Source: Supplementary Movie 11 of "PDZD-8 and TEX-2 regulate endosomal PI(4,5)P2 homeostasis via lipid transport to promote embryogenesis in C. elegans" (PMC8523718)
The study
The authors remove proteins with a lipid-binding SMP domain, alone or together with enzymes that dephosphorylate the membrane lipid PI(4,5)P2, and film the first embryonic cell cycle to test what these proteins do for cell membranes and endosomes.

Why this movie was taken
It compares how a model cargo of the endocytic pathway is handled in two genotypes. Both panels show CAV-1::GFP (green), a tagged caveolin-1 homolog. Left: wild-type (WT). Right: "unc-26; DKO; ocrl-1 RNAi", lacking the phosphatase UNC-26 (synaptojanin) and the SMP proteins PDZD-8 and TEX-2 (DKO), and treated with RNAi against the phosphatase OCRL-1. Each is a live spinning disc confocal view of the equatorial plane of an early embryo, one frame every 5 s; the printed clock (min:s) runs from 00:00 to 17:55. Image size 56.10 × 38.39 µm, apparently per panel; no scale bar is visible in the frames seen.

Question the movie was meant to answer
Where is CAV-1::GFP in each embryo, and how do its location and amount change over time, if at all?

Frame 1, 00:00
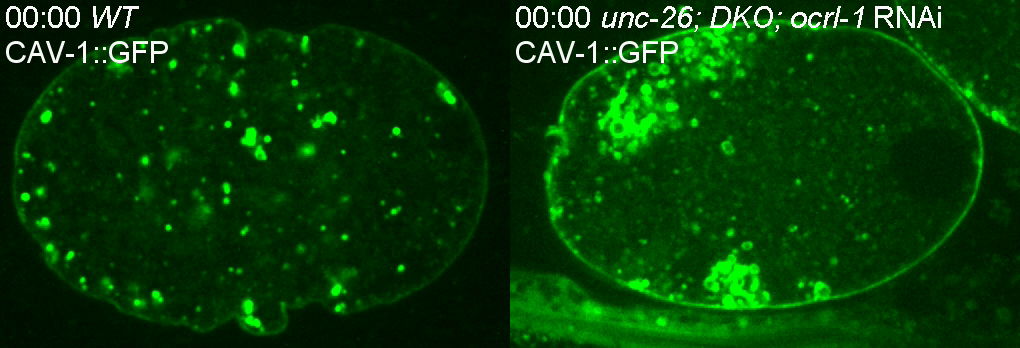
The worm zygote is remodelling its surface after fertilization, and CAV-1::GFP reports the fate of one membrane cargo. Earlier work showed that oocytes store CAV-1 in vesicles that fuse with the plasma membrane around meiosis. The embryo then retrieves it by endocytosis, sorts it through endosomes and degrades it during the first divisions. Endocytic membranes must lose PI(4,5)P2 as they mature. Synaptojanin (UNC-26) and OCRL-1 remove its 5-phosphate, while SMP proteins such as PDZD-8 and TEX-2 are thought to move lipids at ER contacts. The movie tests whether cargo still clears when both activities are depleted.

The wild-type zygote has already internalized most of its CAV-1: compact puncta lie beneath the cortex and through the cytoplasm, and the plasma membrane is only faintly labelled. Its cortex is contracting, with ruffles and opposed mid-embryo indentations that suggest pseudocleavage. In the depleted embryo, CAV-1 outlines the plasma membrane more strongly and fills clusters of ring-shaped vesicles near the cortex, so the protein sits on the limiting membrane of enlarged compartments. These are probably stalled endosomes, though unfused storage vesicles remain possible. Its cortex is smoother and a round, label-free area near one pole is probably a pronucleus, so the two stages may not match exactly.

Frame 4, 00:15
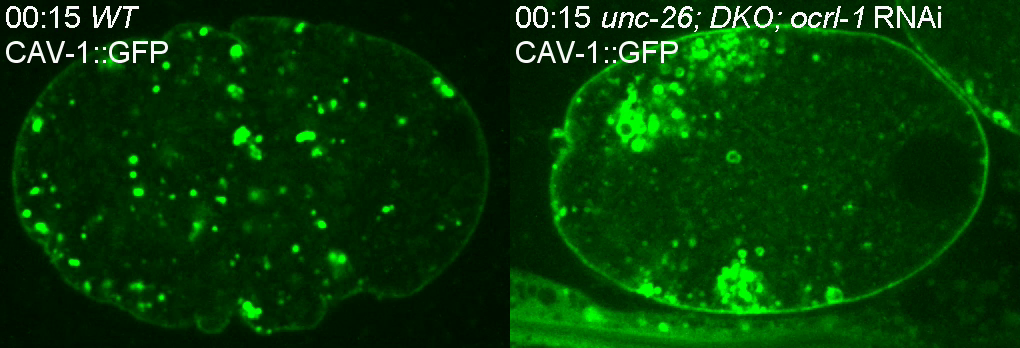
The two embryos differ in how their CAV-1 compartments move. In the wild type, compact CAV-1 carriers shift independently from one 5 s frame to the next, and some enter or leave the optical plane. This suggests small endosomes stirred by cytoplasmic flow and probably carried along the cytoskeleton. The cortex reshapes on the same timescale: the lobe between the lower ruffles broadens, as expected of actomyosin contractility.

In the depleted embryo, the vesicle clusters hold their places near the cortex. A large ring in the upper cluster and an isolated ring of about 1.5 µm deeper in the cytoplasm both persist, and their small displacement is largely shared. The isolated ring rounds up from an irregular outline, so its membrane is deformable. Small puncta still move, so the cytoplasm is not frozen; the big compartments are probably crowded, tethered or simply too large to travel fast. No fusion is clear, and a bright body appearing beside the upper cluster may have moved into focus. Plasma-membrane CAV-1 shows no visible loss, but 15 s is too short to judge clearance.

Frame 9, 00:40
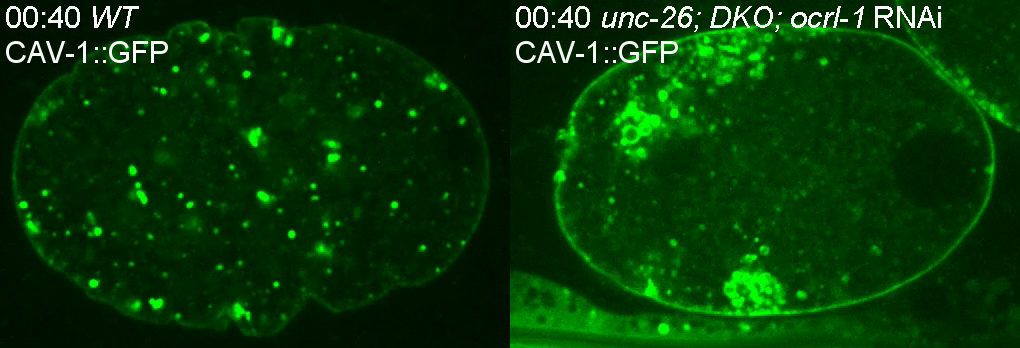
The wild-type cortex is contracting asymmetrically while its CAV-1 endosomes keep dispersing. The lower indentation shifts a few micrometres away from the smooth pole, and ruffling stays confined to the other half. This fits the actomyosin flow toward the anterior that polarizes *C. elegans* zygotes, so the smooth pole is probably posterior. Cytoplasmic CAV-1 carriers mostly drift slowly, one covering roughly 1.5 µm in 25 s, a pace compatible with cytoplasmic streaming. A few larger bodies sharpen or blur as they cross the focal plane, so their changing brightness is not evidence of fusion or degradation.

In the depleted embryo, the enlarged CAV-1 vesicles remain packed in their cortical clusters, now resolved as adjoining rings that have not merged. The isolated deep ring shrinks and vanishes, most simply by leaving focus. A faint label-free area appears beside the upper cluster, possibly the second pronucleus. Plasma-membrane CAV-1 persists, so retrieval is not visibly advancing.

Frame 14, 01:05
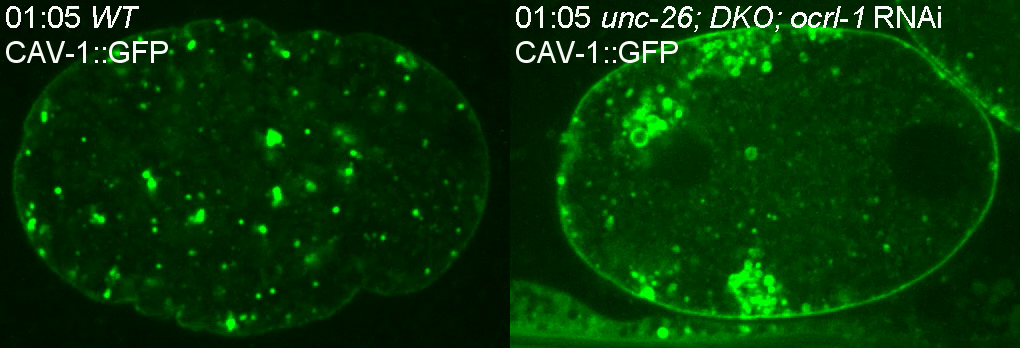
The wild-type cortex is still remodelling quickly. The deep lower indentation relaxes within about 15 s, and a shallower step then forms closer to the smooth pole. Contraction therefore shifts between sites, so a moving indentation need not be a moving patch of cortex and its drift only suggests anterior-directed flow. The new step has itself begun moving toward the ruffling half by 01:05, while the smooth pole stays quiet. Beneath this cortex, several larger CAV-1 bodies hold nearly the same place while small puncta come and go around them. The larger bodies look lumpy, so they are probably clustered endosomes or multi-lobed ones, although unresolved neighbours would look the same.

In the depleted embryo, the label-free area beside the upper cluster sharpens, supporting a second pronucleus. With the other near the opposite pole, this embryo is probably before pronuclear meeting; neither clearly travels. The enlarged CAV-1 vesicles stay clustered. A ring of about 1.5 µm appears suddenly between the pronuclei, more likely entering focus than newly formed. CAV-1 still outlines the plasma membrane without visible clearance.

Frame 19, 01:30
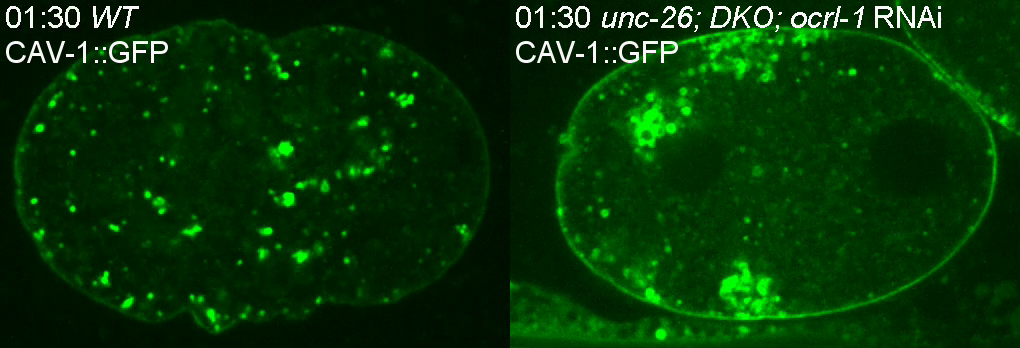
The wild-type zygote folds its cortex inward at a new site. By 01:15 a narrow infolding has formed in the lower cortex away from the smooth pole. It deepens over about 10 s, then broadens. Meanwhile the older step nearer that pole travels about 4–5 µm toward the ruffling half by 01:20, then flattens, and an upper indentation forms near mid-embryo. This second drift in the same direction fits anterior-directed actomyosin flow, although successive contractions at neighbouring sites would look similar. Some larger CAV-1 bodies change shape: one pair separates and its bigger member resolves into smaller lobes, while another lengthens into a bar. This supports clustered, loosely joined endosomes, though rotation through the focal plane could look similar.

In the depleted embryo, the pronucleus nearest the pole moves about 2–3 µm inward, toward its partner, which shifts less. Pronuclear migration therefore proceeds, probably driven by microtubules and dynein, despite the membrane defect. The enlarged CAV-1 vesicles remain clustered, and the isolated ring fades between 01:25 and 01:30, probably leaving focus. CAV-1 still strongly marks the plasma membrane.

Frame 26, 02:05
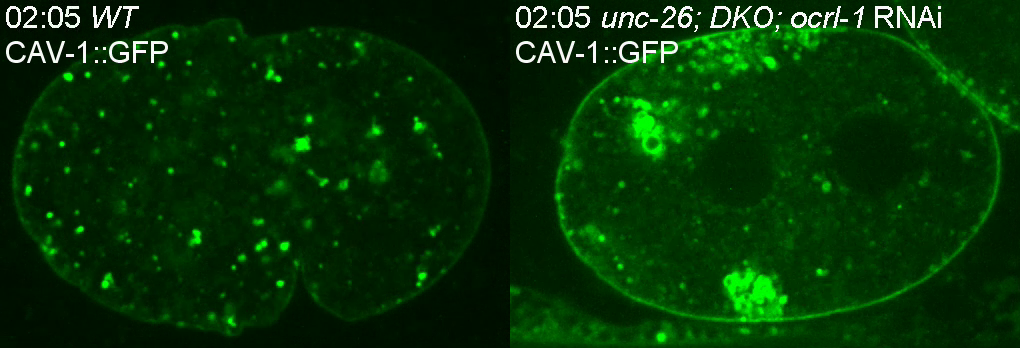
The wild-type zygote now concentrates its contraction into one mid-embryo furrow, probably pseudocleavage. From about 01:40 the lower cortex steps inward, and by 02:05 it forms a narrow cleft roughly 6–7 µm deep. The opposing fold is most prominent near 01:50, then becomes shallow. The half away from the smooth pole still ruffles, as expected where anterior actomyosin is stronger. CAV-1 remains punctate and weak on the furrow membrane. One endosome draws out a thin extension, perhaps a tubule or a string of small vesicles, while the larger lobed body nearby persists.

In the depleted embryo, the pronuclei accelerate toward each other: each moves about 3 µm in the last 10 s, and their centres are now about 15 µm apart. Both migrate, so dynein pulling along microtubules probably still works. The departing pronucleus leaves the neighbouring CAV-1 cluster behind, so that cluster is not attached to it. A ring of about 2 µm stays distinct there, and plasma-membrane CAV-1 still shows no clear loss.

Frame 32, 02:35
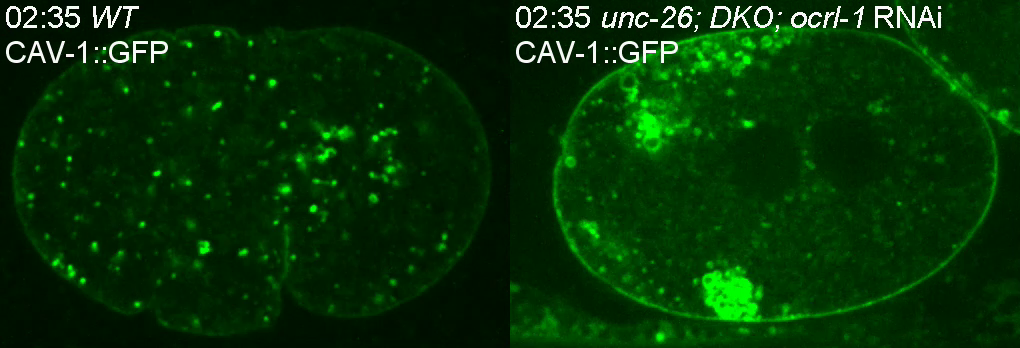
The wild-type zygote deepens its mid-embryo furrow and gathers CAV-1 endosomes in the smooth half. The open cleft narrows until its membranes lie together, forming a fold about 10 µm deep that is still only faintly labelled. Lobed and chain-like endosomes collect in two central groups while nearby cytoplasm empties. Flow or dynein transport toward centrosomes could do this, but no pronucleus is clearly resolved.

In the depleted embryo, the pronuclei close to about 9 µm between centres, more slowly than before, leaving a narrow gap lined with small CAV-1 vesicles. One elongated carrier beside the upper cluster moves about 2 µm toward the nearer pronucleus between 02:10 and 02:15, then slows at its edge. Microtubule transport of small carriers therefore probably still works. The lower cluster shifts about 2.5 µm along the cortex as a packed unit, possibly carried by cortical flow. Its rings stay separate, and plasma-membrane CAV-1 persists.

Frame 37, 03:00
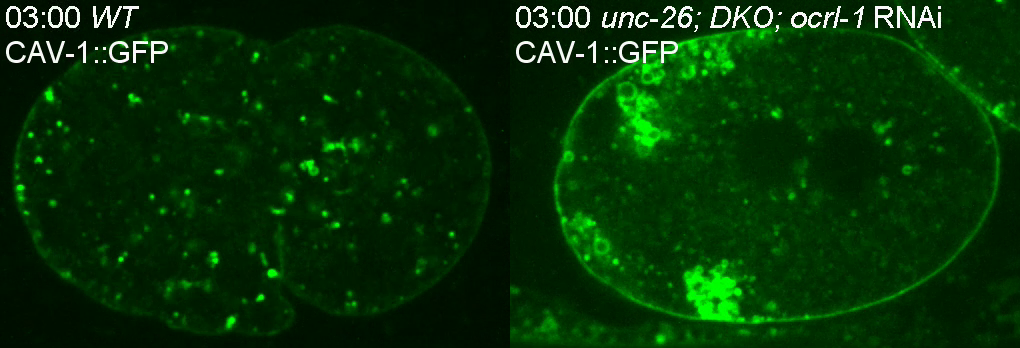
The depleted embryo's cortex is probably flowing anteriorly and carrying its enlarged CAV-1 compartments along. The lower cluster moves another 2 µm or so toward the pole away from the pronuclei, while two groups nearer that pole shift about 1 µm the same way. This speed, about 5 µm/min, fits known anterior cortical flow in worm zygotes. The lower cluster loosens, so its separate rings show better; they remain packed but unmerged. Another ring near that pole sharpens over 10–15 s, more likely entering focus than forming. The pronuclei stop closing, still about 9 µm apart with CAV-1 vesicles between them, so they are probably nearly touching. Plasma-membrane CAV-1 persists.

The wild-type zygote keeps its pseudocleavage furrow while the opposite indentation deepens, and the lower ruffling lobe bulges over the cleft. The outer of its two central endosome groups thins and scatters, so that gathering is transient. Many carriers still look like chains or bars, and the membrane stays weakly labelled.

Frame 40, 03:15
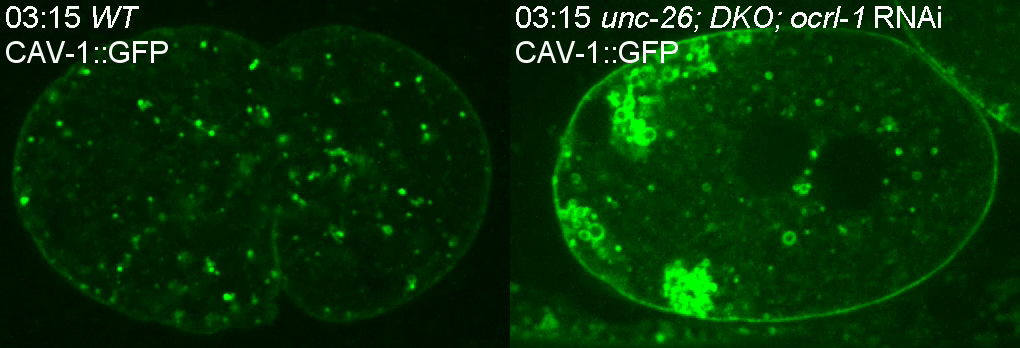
The depleted embryo's anterior cortical flow appears to be speeding up, and it sweeps the stalled CAV-1 compartments along with it. The lower cluster travels about another 3 µm away from the pronuclei, from roughly 8 µm/min at first to about 13 µm/min by 03:15. The small group nearer the anterior pole slides about 1.5 µm along the cortex. Faster movement farther from the pole would crowd the compartments anteriorly. The lower cluster stays compact, so tethering to the cortex or mutual adhesion probably holds it together. Beside the anterior group's large ring, a smaller ring now resolves, touching but unmerged.

The pronuclei hold their spacing but begin to turn as a pair: the line joining them tilts from about 10° to 16° off the embryo's long axis. In other worm zygotes dynein rotates the joined pronuclei and their centrosomes, and this may be its onset. Small CAV-1 vesicles line up in a row between them, probably trapped at the interface or gathered by centrosomal microtubules. A ring below them appears only at 03:15, most simply by entering focus.

The wild-type zygote relaxes the lobe overhanging its furrow while the fold itself persists. Its endosomes remain small and scattered, and its membrane stays faint.

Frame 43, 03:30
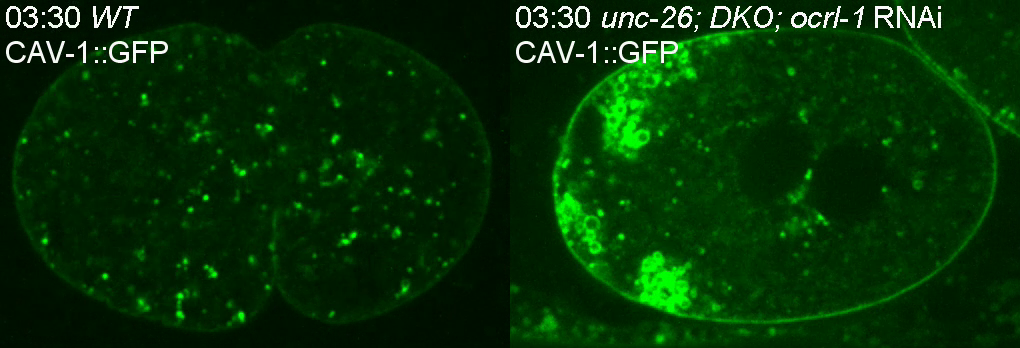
The depleted embryo keeps drawing its cortical CAV-1 compartments toward the presumed anterior. The lower cluster moves about 2.5 µm as a unit, at roughly 10 µm/min, so the flow is sustained but no longer clearly accelerating. The group nearer the pole slides only about 1 µm along the cortex, and the gap between them narrows. The small ring touching that group's large ring blurs while another sharpens just beyond it. The large ring does not grow, so focus changes explain this better than fusion.

The pronuclei hold their spacing while small vesicles form a string between them that fans out below, possibly gathered by centrosomal microtubules. The isolated ring below them dims and disappears by 03:30, probably leaving focus. Plasma-membrane CAV-1 still shows no visible clearance.

The wild-type zygote rounds off the lobe beside its furrow, so the mouth of the cleft widens while the inner fold persists. Its central chain-like endosomes loosen into dimmer puncta, and several small bodies lie beneath the lower cortex near the furrow.

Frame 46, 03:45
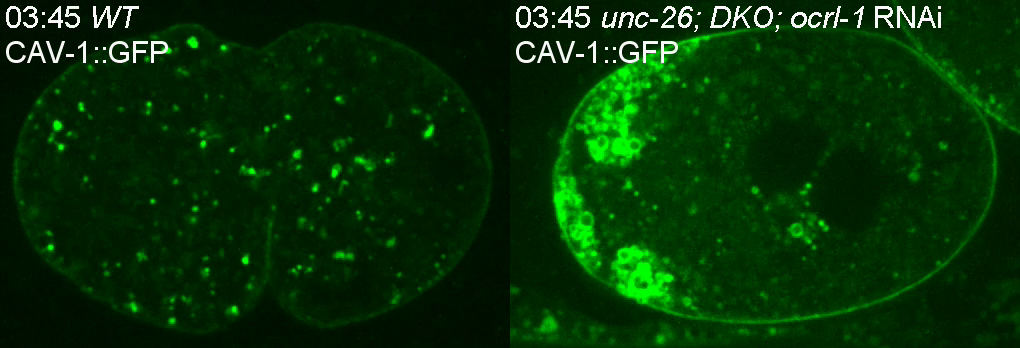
The depleted embryo is gathering its enlarged CAV-1 compartments toward the presumed anterior pole from both sides. The lower cluster travels about 2.5 µm along the cortex at roughly 10 µm/min, and the upper cluster now shifts more than 1 µm poleward. The group between them moves only about 0.5 µm. Such convergence with little movement near the pole is expected where anterior cortical flow ends, which strengthens the flow interpretation. The upper cluster's inner end loosens into two ring-bearing clumps, while its rings stay separate.

The pronuclei hold nearly the same spacing, but the line joining them turns further, from about 20° to 30° off the long axis, so the pair is rotating rather than resting. The vesicle string between them thins, and small puncta remain at its lower end, where a ring of about 1.5 µm comes into view by 03:40 and persists. A centrosome there may be collecting them, though entry into focus could explain the ring. Plasma-membrane CAV-1 persists.

The wild-type zygote keeps its furrow fold and raises a small bulge in the opposite cortex, so contractility continues on the ruffling half. Its endosomes stay small and dispersed.

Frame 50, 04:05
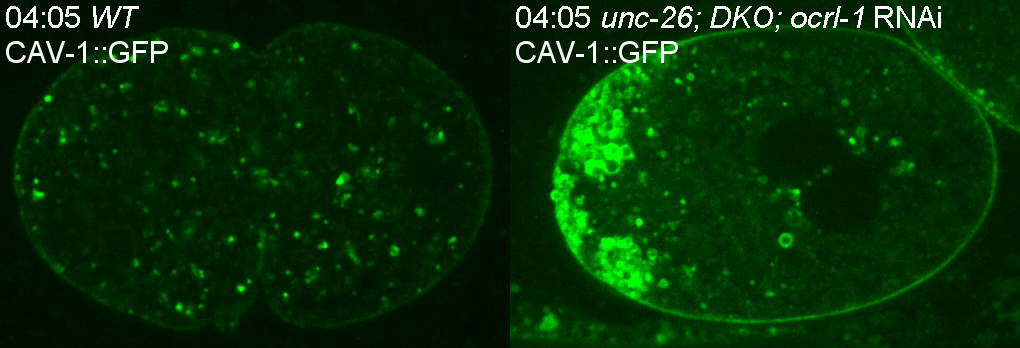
The depleted embryo is rotating its paired pronuclei. The line joining their centres swings from about 30° to almost 50° off the embryo's long axis in steady steps of about 5° per 5 s, and spacing tightens from about 8 to 7 µm. Small CAV-1 vesicles now sit at both ends of the interface, with a string between. In other worm zygotes the centrosomes lie there and dynein turns the complex, so these vesicles are probably collecting at both centrosomes. The 1.7 µm ring drifts away from the lower puncta, so it is at most loosely held there.

The lower CAV-1 cluster still moves poleward, but only about 2 µm in 20 s, so cortical flow is slowing. The upper cluster spreads toward the polar group, and its rings remain unmerged. Some nearby puncta drift inward, perhaps with the cytoplasmic return flow. Plasma-membrane CAV-1 persists.

The wild-type zygote starts withdrawing its furrow fold, which shortens by several micrometres, as expected of pseudocleavage. Its endosomes remain small and dispersed, a few resolving as tiny rings, and its membrane stays faint.

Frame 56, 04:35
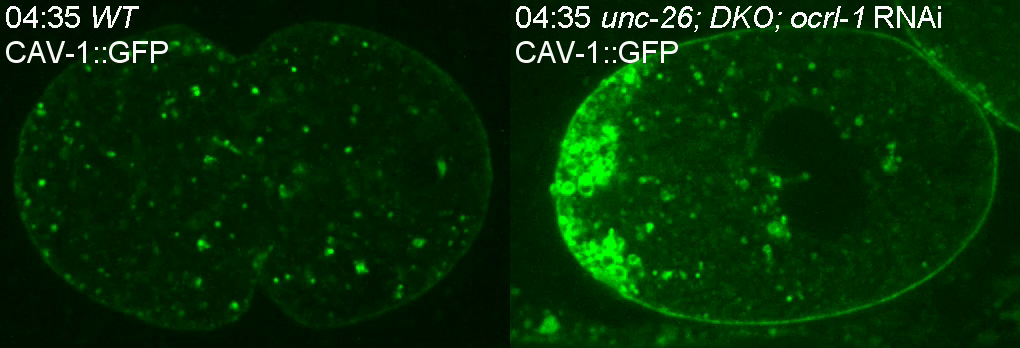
The depleted embryo's pronuclear complex keeps turning. The line joining the pronuclear centres swings from just under 50° to about 64° off the long axis at nearly constant spacing; most of this is complete by 04:25, so rotation is slowing. The CAV-1 string between the pronuclei shortens from the far side, leaving a stub that reaches partway in, and their boundary becomes hard to see. They are probably pressing tightly together, excluding small endosomes, though tilt could hide the rest. Vesicles concentrate in a group at each end of the interface, supporting collection around the two centrosomes. The 1.7 µm ring stays put as small vesicles gather beside it, then shrinks and disappears near 04:25, probably leaving focus.

At the anterior pole, the upper cluster advances about 2 µm and meets the polar group, while the lower cluster gains about 1.5 µm. Distinct rings now touch without merging, and plasma-membrane CAV-1 persists.

The wild-type zygote unzips its furrow: by 04:30 the closed fold opens into a shallower wedge as contractility relaxes. Its endosomes stay small and dispersed.

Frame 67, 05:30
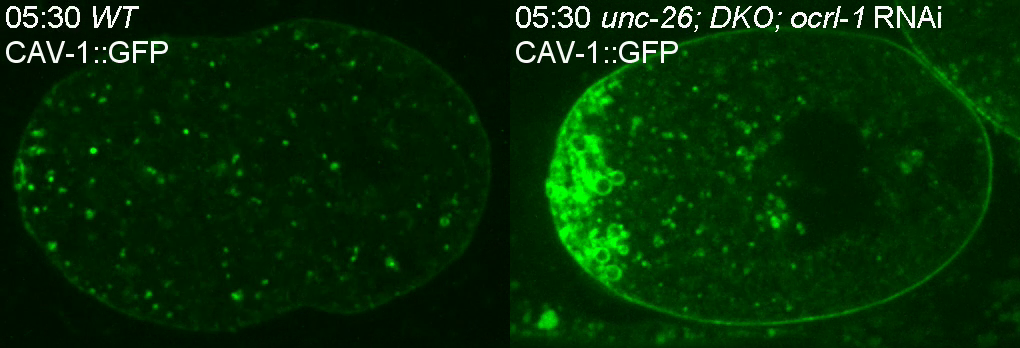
The depleted embryo's anterior cortical flow has largely stopped, leaving the enlarged CAV-1 compartments parked as a nearly continuous cap. The lower cluster, which covered several micrometres per minute earlier, now hardly advances, and the gap to its upper partner narrows mainly as vesicles along the cortex fill it. At the upper cluster's inner edge, two rings about 1.5–2 µm wide appear by 04:55 and stay together for 35 s without merging. Crowding is evidently not enough to make these membranes fuse.

The pronuclei look like one label-free area and the string between them is gone, as expected if they are tightly apposed. The vesicle groups at their flanks, probably around the centrosomes, lie closer to the long axis and about 1.5 µm farther apart, so rotation is slow now. Plasma-membrane CAV-1 persists.

The wild-type zygote resolves its furrow into shallow indentations and largely smooths its ruffles, ending pseudocleavage. Its larger lobed bodies have mostly gone from view, and its punctate CAV-1 is down to about 40% of its starting signal while the diffuse cytoplasmic signal keeps nearly 60%. Bleaching therefore probably explains only part of the loss, and degradation in endosomes, known for CAV-1 in one-cell embryos (PMC5682282), is a likely remainder.

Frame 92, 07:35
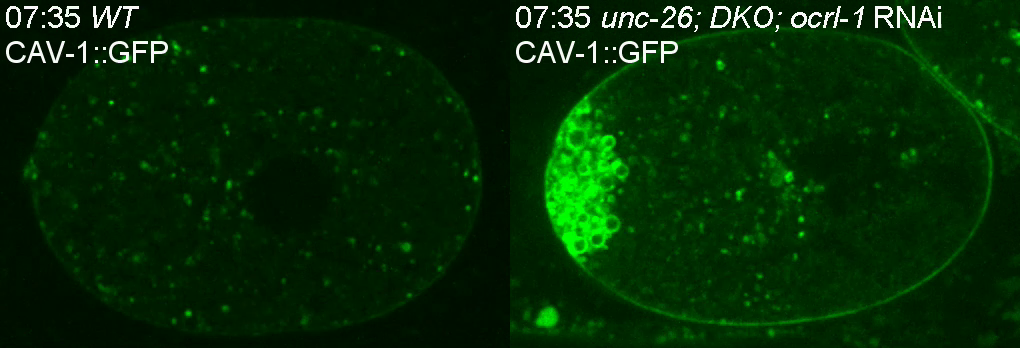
The wild-type zygote moves a label-free nucleus from near the smooth pole toward its centre, probably the pronuclear complex centring through dynein pulling on microtubules. It comes into view by about 06:00 and travels roughly 8 µm by 07:35, which strengthens the smooth pole as posterior. CAV-1 puncta now gather on its leading side, perhaps near a centrosome. The cortex rounds up, while a small CAV-1 patch persists at the anterior tip. The brightest puncta lose about a third of their brightness since 05:30 while the diffuse cytoplasmic signal falls only about an eighth, so degradation probably adds to bleaching.

The depleted embryo packs its enlarged CAV-1 compartments into one compact anterior cap: the gap between the clusters fills, the margins draw in, and rounder rings stand out. Neighbouring rings remain in contact for a minute or more without merging. The vesicle groups flanking the pronuclei now lie nearly along the long axis, so rotation is almost complete, yet the complex remains posterior of centre. Its label-free area becomes less distinct, possibly nuclear envelope breakdown or a focus shift. Plasma-membrane CAV-1 persists.

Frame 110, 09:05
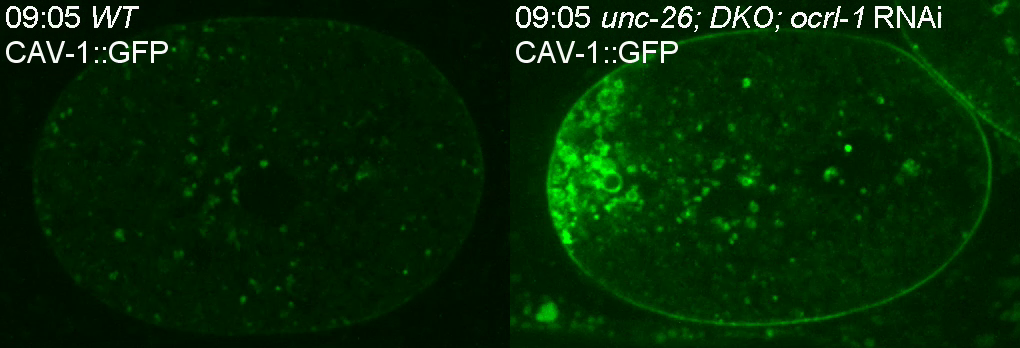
The depleted embryo's anterior cap of enlarged CAV-1 compartments comes apart. It stays compact until about 08:05, then its inner edge frays, its upper part thins, and by 09:05 gaps split it into loose groups and strings. More small CAV-1 vesicles occupy the cytoplasm between cap and centre. The loss of a common edge suggests that whatever held the cap together has weakened, probably as anterior cortical actomyosin relaxes on entry into mitosis while aster microtubules pull vesicles inward. Some compartments may instead have left focus, so the dimmer cap does not establish degradation. A roughly 2 µm ring stands out at 09:05, without a visible fusion producing it.

Vesicles increasingly surround a small label-free zone at the anterior end of the central complex, possibly a centrosome of a forming spindle. Plasma-membrane CAV-1 persists.

The wild-type nucleus moves another 2–3 µm anteriorly, and its label-free area shrinks, from approaching envelope breakdown or a focus change. CAV-1 puncta remain on its leading side, while the anterior-tip patch disappears.

